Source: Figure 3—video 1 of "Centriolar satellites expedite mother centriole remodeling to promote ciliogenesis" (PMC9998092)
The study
The authors made mice lacking PCM1, a protein needed to form centriolar satellites (small granules around the centrosome and ciliary base), and test what satellites do in building centrioles and cilia. Among the cells examined are ependymal cells, which line the brain ventricles and carry many motile cilia.

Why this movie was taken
It is the wild-type control for comparing ciliary movement with cells lacking PCM1. Primary ependymal cells were isolated from newborn (P0–P3) wild-type mice, grown in culture and filmed live 14 days after serum withdrawal. It is a single greyscale panel of high-speed video microscopy (60x water-immersion objective, 250 frames per second, so 4 ms per frame); no fluorescent marker is described. The printed clock runs from 0 to 396 ms; the file has 299 frames but only about 101 distinct ones, so images repeat. Scale bar 5 µm. The frames carry no labels identifying the cilia or the round bodies.

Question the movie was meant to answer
How do the cilia of a wild-type ependymal cell move over time, and how does the movement of individual cilia relate to that of their neighbours?

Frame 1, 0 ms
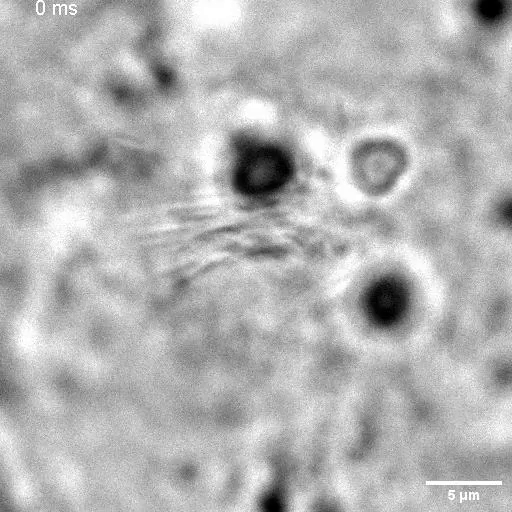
A wild-type ependymal cell carries a tuft of motile cilia on its apical surface, the face that lines the ventricle in the brain and faces the medium here. Each cilium grows from a basal body anchored beneath the membrane. Dynein motors slide the axoneme's microtubule doublets against one another, and because that sliding is restrained, the shaft bends. Work on ependyma shows that alternating power and recovery strokes, with basal bodies oriented alike, let a tuft push cerebrospinal fluid one way. Neighbouring cilia can be coupled through the fluid and by their anchorage at the cell surface. This control, with PCM1 and therefore satellites intact, tests how regularly each cilium beats and whether neighbours stay in step.

At 0 ms the cilia lie swept to one side as a loose bundle of fine, gently curved shafts, fanning out over several micrometres beneath the large dark body. Their similar lean suggests a shared orientation and perhaps a similar stroke phase, but one frame cannot show beating or its direction. Small dots at the bundle's opposite end, between the round bodies, may be ciliary bases or shafts seen end-on. The round bodies are unidentified, possibly blebs or debris, and could serve as stationary references if they stay put.

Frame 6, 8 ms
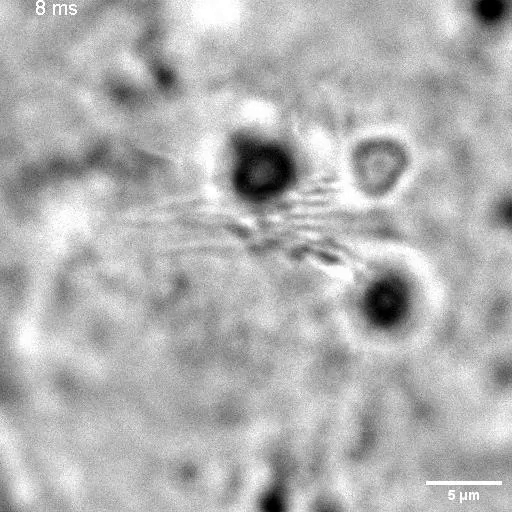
The cilia are actively bending, and much of the tuft changes posture within 8 ms. At 4 ms the tuft is still leaning to its original side: the bundle narrows and straightens while its tips reach farther out than at 0 ms, so the first image caught cilia still arriving there. By 8 ms the proximal parts have tilted across, several nearly parallel shafts show on the opposite side, between the round bodies, and the lowest ones tilt toward the lower dark body. The round bodies hold still, so the cilia are moving rather than the stage. A coordinated change this fast fits dynein-driven bending, with neighbours close in phase. It is the start of a reversal, but which stroke this is remains open.

The tuft is not in perfect unison: faint, straight shafts still reach toward the original side, either lagging cilia or distal shafts trailing behind bases that have already bent across. A few thin shafts also rise beside the upper dark body, across the tuft's main axis. Shafts now lie where the small dots were, which cannot tell ciliary bases from shafts seen end-on.

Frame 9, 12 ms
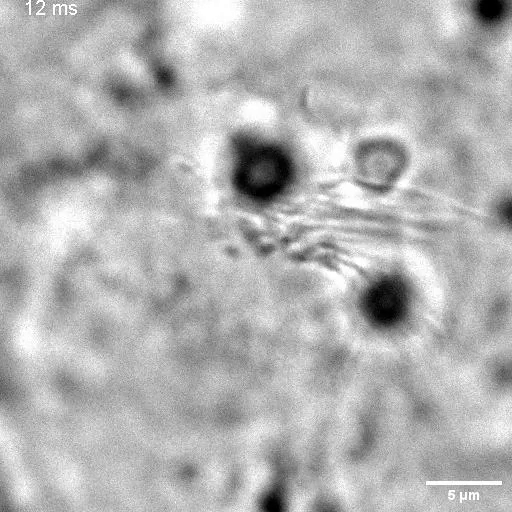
The tuft has completed its swing: within 12 ms of the start, most cilia have crossed from one side of their anchorage to the other. The shafts that still reached toward the original side at 8 ms are gone, so any laggards have caught up or left focus. Long, nearly parallel shafts now stream between the pale round body and the lower dark one, some reaching roughly 10 µm past the tuft. Such a fast, shared reversal suggests dynein activity switching almost together across similarly oriented axonemes. It would suit a power stroke, but only the return's speed and shape can test that.

Phase or orientation still varies a little, since the lowest shafts curve toward and past the lower dark body while the rest lie straighter. Dark dots and short segments sit at the trailing edge of the swept shafts, where proximal shafts or bases would be uncovered. The pale body's lower edge has changed, perhaps because a cilium overlaps or pushes it, so the dark bodies are safer references.

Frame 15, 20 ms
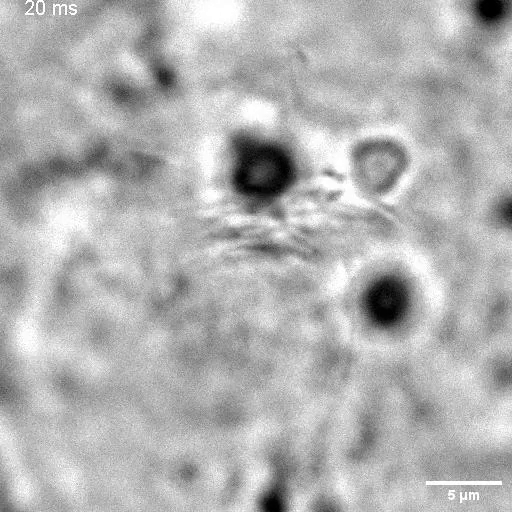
The tuft has reversed and is swinging back toward its starting side, so the cilia are beating back and forth rather than making a single sweep. The turnaround is quick: at 16 ms most shafts still extend to the far side, but the lowest ones have already drawn back from the lower dark body. By 20 ms most of the long parallel array is gone and shafts lie beneath the upper dark body, reaching the original side. The group probably reverses as dynein activity shifts across each axoneme. A curved shaft below the pale body still points the other way, so neighbours turn close together but not in unison.

The return is not obviously slower than the outward swing, so neither can yet be called the power stroke. At 16 ms sharp dots border the starting edge of the patch. By 20 ms they have faded and others show between the round bodies, as at 0 ms. This fits different ciliary bases or proximal shafts being uncovered at whichever edge the cilia lean away from.

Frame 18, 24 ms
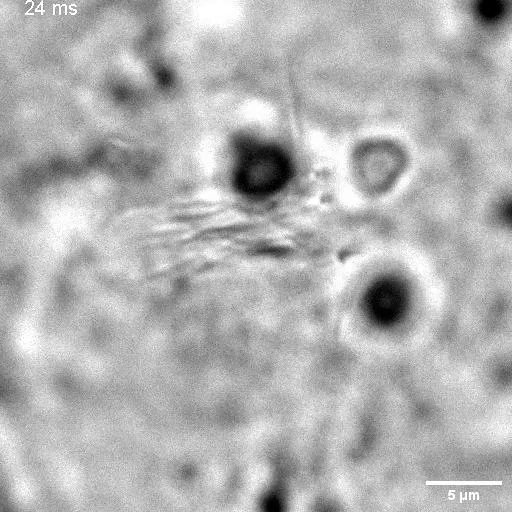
The tuft has completed most of its return, so wild-type cilia cross their anchorage in both directions within a few frames. At 20 ms only short shafts showed beneath the upper dark body. By 24 ms a broad array of long, nearly parallel shafts reaches roughly 10 µm to the starting side, and the curved laggard below the pale body is gone. The posture at 0 ms has recurred and is already slightly passed, so one out-and-back excursion takes about 23 ms, roughly 43 beats per second. That is fast but plausible: rat ependymal cilia averaged about 36 per second at 37 °C [PMC3555703]. Both crossings fit within about two frames, so speed alone still does not identify the power stroke.

Coordination is strong but incomplete: the lowest shafts angle away from the rest, and one thin shaft beside the upper dark body points almost perpendicular to the array, perhaps a cilium with a different orientation or phase. The dots between the round bodies persist, slightly shifted, while a new one appears near the lower dark body, consistent with bases or proximal shafts uncovered as the cilia lean away.

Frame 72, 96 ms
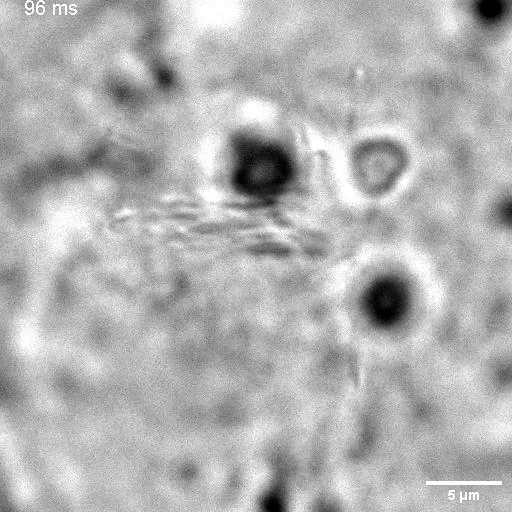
The main tuft is still beating at about the same rate and over the same range, with no sign of slowing or spreading out of step. In the latest beat, most shafts lie on the starting side at 72 ms, are crossing at 76 ms, reach the far side by 80–84 ms, turn back by 88 ms and extend to the starting side again by 92–96 ms. That is one beat in about 23 ms, or roughly 43 per second, and it fits three beats since 24 ms. The crossings look equally quick at 4 ms sampling, so the power stroke remains unidentified.

Shared orientation and fluid coupling probably keep this group in step. The thin cilia beside the upper dark body do not follow it. The tallest stood nearly perpendicular to the array at 24, 56 and 92 ms, about 34 ms apart, while the tuft was home, crossing and home again. They therefore beat across the main axis and more slowly, perhaps because they are weakly coupled or belong to a neighbouring cell whose border is not visible. Another thin shaft, below the lower dark body, also points across the axis.

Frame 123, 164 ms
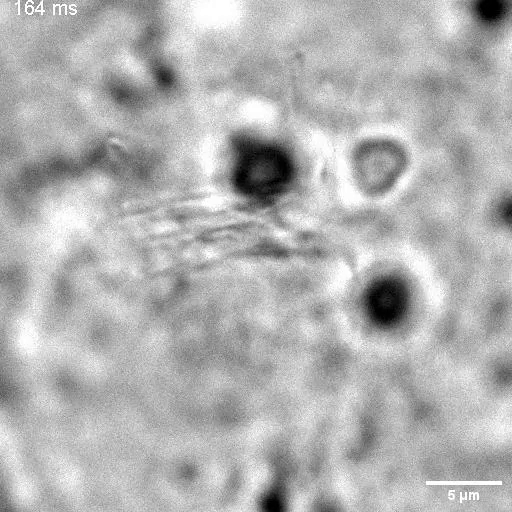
The main tuft keeps its rhythm and its grouping: about three more beats have passed, with no visible loss of rate, range or coordination. In the latest one, the shafts lie on the starting side at 140 ms, draw in at 144, cross at 148, occupy the far side at 152–156, and are back by 160–164. Three beats in about 69 ms keep the period near 23 ms, or roughly 43 beats per second. Steady dynein switching probably sets this rhythm, while fluid coupling and shared orientation help keep neighbours together.

On the outward crossing at 144 ms, faint, straight shafts linger on the starting side after proximal parts have tilted across, as they did at 8 ms. The return shows no such trailing shafts by 160 ms. This hints at different stroke shapes, but 4 ms sampling is too coarse to name the power stroke.

The tallest thin shaft beside the upper dark body stands nearly perpendicular at 128 ms, with the tuft on the far side, and again at 164 ms, with the tuft home. That 36 ms spacing shows these off-axis cilia keep a slower beat of their own, so they are neither a sideways part of the tuft's stroke nor locked to it.

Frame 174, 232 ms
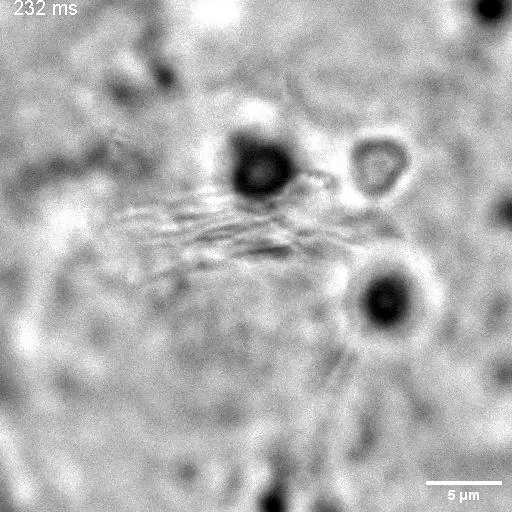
The main tuft is still beating in the same coordinated way after about three more beats. Its cilia lie on the starting side at 208 ms, draw in at 212, cross at 216, reach the far side at 220–224, cross back at 228 and are mostly home by 232. Matching phases fall 68 ms after the last described beat, and six beats since 76 ms took about 140 ms. Both give roughly 23 ms, or 43 per second, with no clear change in rate given 4 ms sampling.

Neighbours remain close but not identical in phase: at 232 ms some shafts still reach the far side, and one beside the upper dark body is strongly curved. The thin shafts beside that body again run to their own time. One nearer the pale body stands tall at 188 ms with the tuft home, and again at 216–220 ms as the tuft crosses outward, about 30 ms later. They are probably differently oriented cilia beating more slowly than the tuft. The pale body's edge shifts by less than 0.1 µm with the tuft's beat, even on the side no shafts cross, so the cilia may nudge it slightly as well as overlap it. Its shape does not change lastingly.

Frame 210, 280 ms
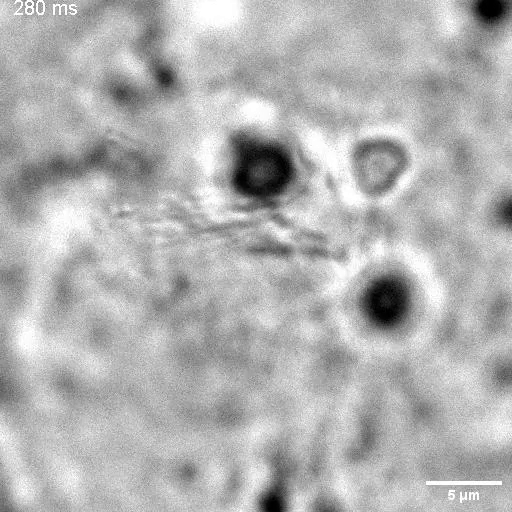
The main tuft keeps the same rhythm and sweep for about two more beats, so beating still shows no decline in rate, range or coordination. Its cilia cross outward at 260 ms, lie on the far side at 264–268, cross back at 272, extend on the starting side at 276 and narrow into a straighter bundle there by 280, their tips at full reach. The outward crossing comes 44 ms after the one at 216 ms. Eight beats since 76 ms took 184 ms, which supports about 23 ms per beat, or 43 per second. Both crossings again look equally fast, so the power stroke remains unidentified.

The thin shafts beside the upper dark body stand almost perpendicular to the array at 276 ms, as the tuft arrives home, then tilt and shorten by 280. The tallest took the same pose at 240 ms, when the tuft was crossing outward, and the one nearer the pale body did so at 244–248 ms. These cilia therefore have no fixed timing with the tuft: they repeat every 30–36 ms, against its 23. Shared fluid has not entrained them, perhaps because their orientation or intrinsic rate differs too much.

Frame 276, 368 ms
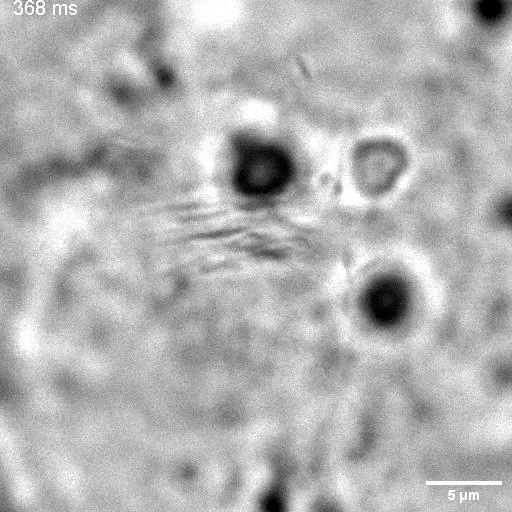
The main tuft has completed about four more beats with its timing, range and grouping unchanged. Its cilia lie on the starting side at 344–348 ms, draw in and begin crossing at 352, reach the far side by 356–360, cross back at 364 and are mostly home at 368. Far-side arrival and return each come 92 ms after their counterparts at 264–272 ms, which again gives 23 ms per beat, or about 43 per second. Such steadiness fits a sustained ATP supply and regular dynein switching, though neither is measured here.

Faint shafts again linger on the starting side at 352 ms while others have drawn in. Their return at this point of the beat, as at 8 and 144 ms, suggests distal shafts trailing a bend that starts near the base rather than random laggards. Returning shafts arch at 364 ms. The two crossings may therefore differ in shape, but the power stroke stays unidentified.

Short thin segments several micrometres beyond the upper dark body at 360–368 ms are probably distal parts of the off-axis cilia. The one nearer the pale body stands tall at 304, 332 and 364 ms, about 30 ms apart, and so falls at a different point of the tuft's beat each time.

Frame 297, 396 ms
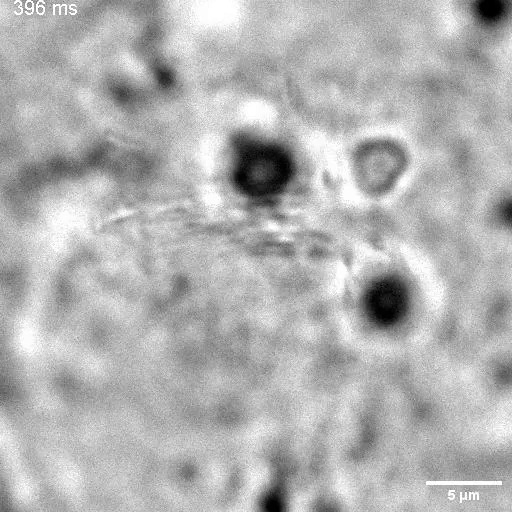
The main tuft completes about one more beat and ends the recording with its rhythm and coordination intact. Its cilia are extended on the starting side at 372 ms, cross outward at 376, fill the far side by 380–384, cross back at 388 and are home again at 396. Return crossings at 20 and 388 ms bracket 16 beats, again giving 23 ms per beat, or about 43 per second.

Dots border the trailing edge at both extremes, between the round bodies at 372 ms and beneath the upper dark body at 384. They reappear in nearly the same places beat after beat, as anchored bases or proximal shafts would when the cilia lean away. The tallest off-axis shaft is nearly perpendicular to the array at 372 ms, about 32–36 ms after its previous upright pose, so it ends the movie as it began, beating more slowly than the tuft.

These wild-type cilia therefore keep a shared beat within the main tuft, probably through similar basal-body orientation and fluid coupling, while a few cilia beside it beat across its axis at slower rates. The power stroke stays unresolved, and one control cell cannot show whether satellites contribute to this coordination.

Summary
A wild-type ependymal cell drives its main tuft of motile cilia back and forth throughout the 396 ms recording. Dynein sliding, restrained within each axoneme, is known to produce such bending; here only the resulting movement is visible. At 0 ms most shafts lean to one side, and their tips reach farthest at 4 ms. They are crossing by 8 ms, reach the far side by 12 ms, turn back by 20 ms and are largely home by 24 ms. The tuft repeats this cycle about 17 times, at 23 ms per beat or 43–44 per second, with the same rate in both halves of the movie and no loss of coordination. A few thin cilia beside the upper dark body beat across the tuft's axis at slower rates, about 28 and 34 per second. The dark round bodies stay put, so the cilia are moving rather than the stage. Similar basal-body orientation and fluid coupling probably hold the main group together, though neither was measured. In the brain, asymmetric strokes of such tufts move cerebrospinal fluid. Here the two crossings take similar times, so the power stroke and flow direction remain unknown.

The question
The movie answers the first part clearly: wild-type cilia beat rapidly, rhythmically and over a steady range, shown by 0–24 ms, the matching cycles at 72–96, 260–280 and 372–396 ms, and the kymograph. It answers the second part partly. Within the tuft, neighbours swing the same way on one shared frequency, with small differences in phase: a curved shaft still points to the far side at 20 ms, and some reach there at 232 ms. The off-axis cilia share neither that direction nor that frequency, so coordination is strong but local. Overlapping shafts, focal changes and only about six images per beat prevent following one cilium through its cycle. In the authors' Pcm1−/− movie of the same culture age, the tuft moves mainly at about 16 per second, in several directions and with less of its area on one frequency. One cell of each kind cannot show how PCM1 produces that difference.

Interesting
1. The cilia beside the upper dark body run to their own clocks. The tallest stands nearly perpendicular to the array at 24, 56, 92, 128, 164, 240, 276 and 372 ms, at changing points of the tuft's beat. They may have differently oriented basal bodies, or belong to a neighbouring cell; in zebrafish epithelia cilia synchronise only locally, and those of one cell beat at similar rates [PMC9940908]. A sideways recovery stroke is unlikely, since it would keep the tuft's rhythm and rat ependymal cilia beat almost in one plane [PMC3555703]. Confident about the separate rhythms, not about their cause. Staining cell borders and basal feet after filming would test it.

2. The kymograph, taken across the tuft, contains slanted dark bands within each beat. When beats are pooled, shafts near the middle of the tuft sway sideways by about 1 µm, and neighbouring lines sway the same way together. This fits a shared change of lean or arch better than a metachronal wave. Low confidence, since overlap and focus changes contribute. Faster filming with several parallel kymographs would separate these.

3. Pooling beats at equal phase sharpens the timing to about 1 ms: the outward crossing takes about 4.6 ms and the return about 5.5 ms, a difference within the uncertainty. On each outward crossing faint distal shafts trail on the starting side after proximal parts have tilted over, as a recovery stroke bending from the base might do. Low confidence, because height above the cell is not seen. Filming from the side at higher speed, with tracer beads to measure flow, would test it.

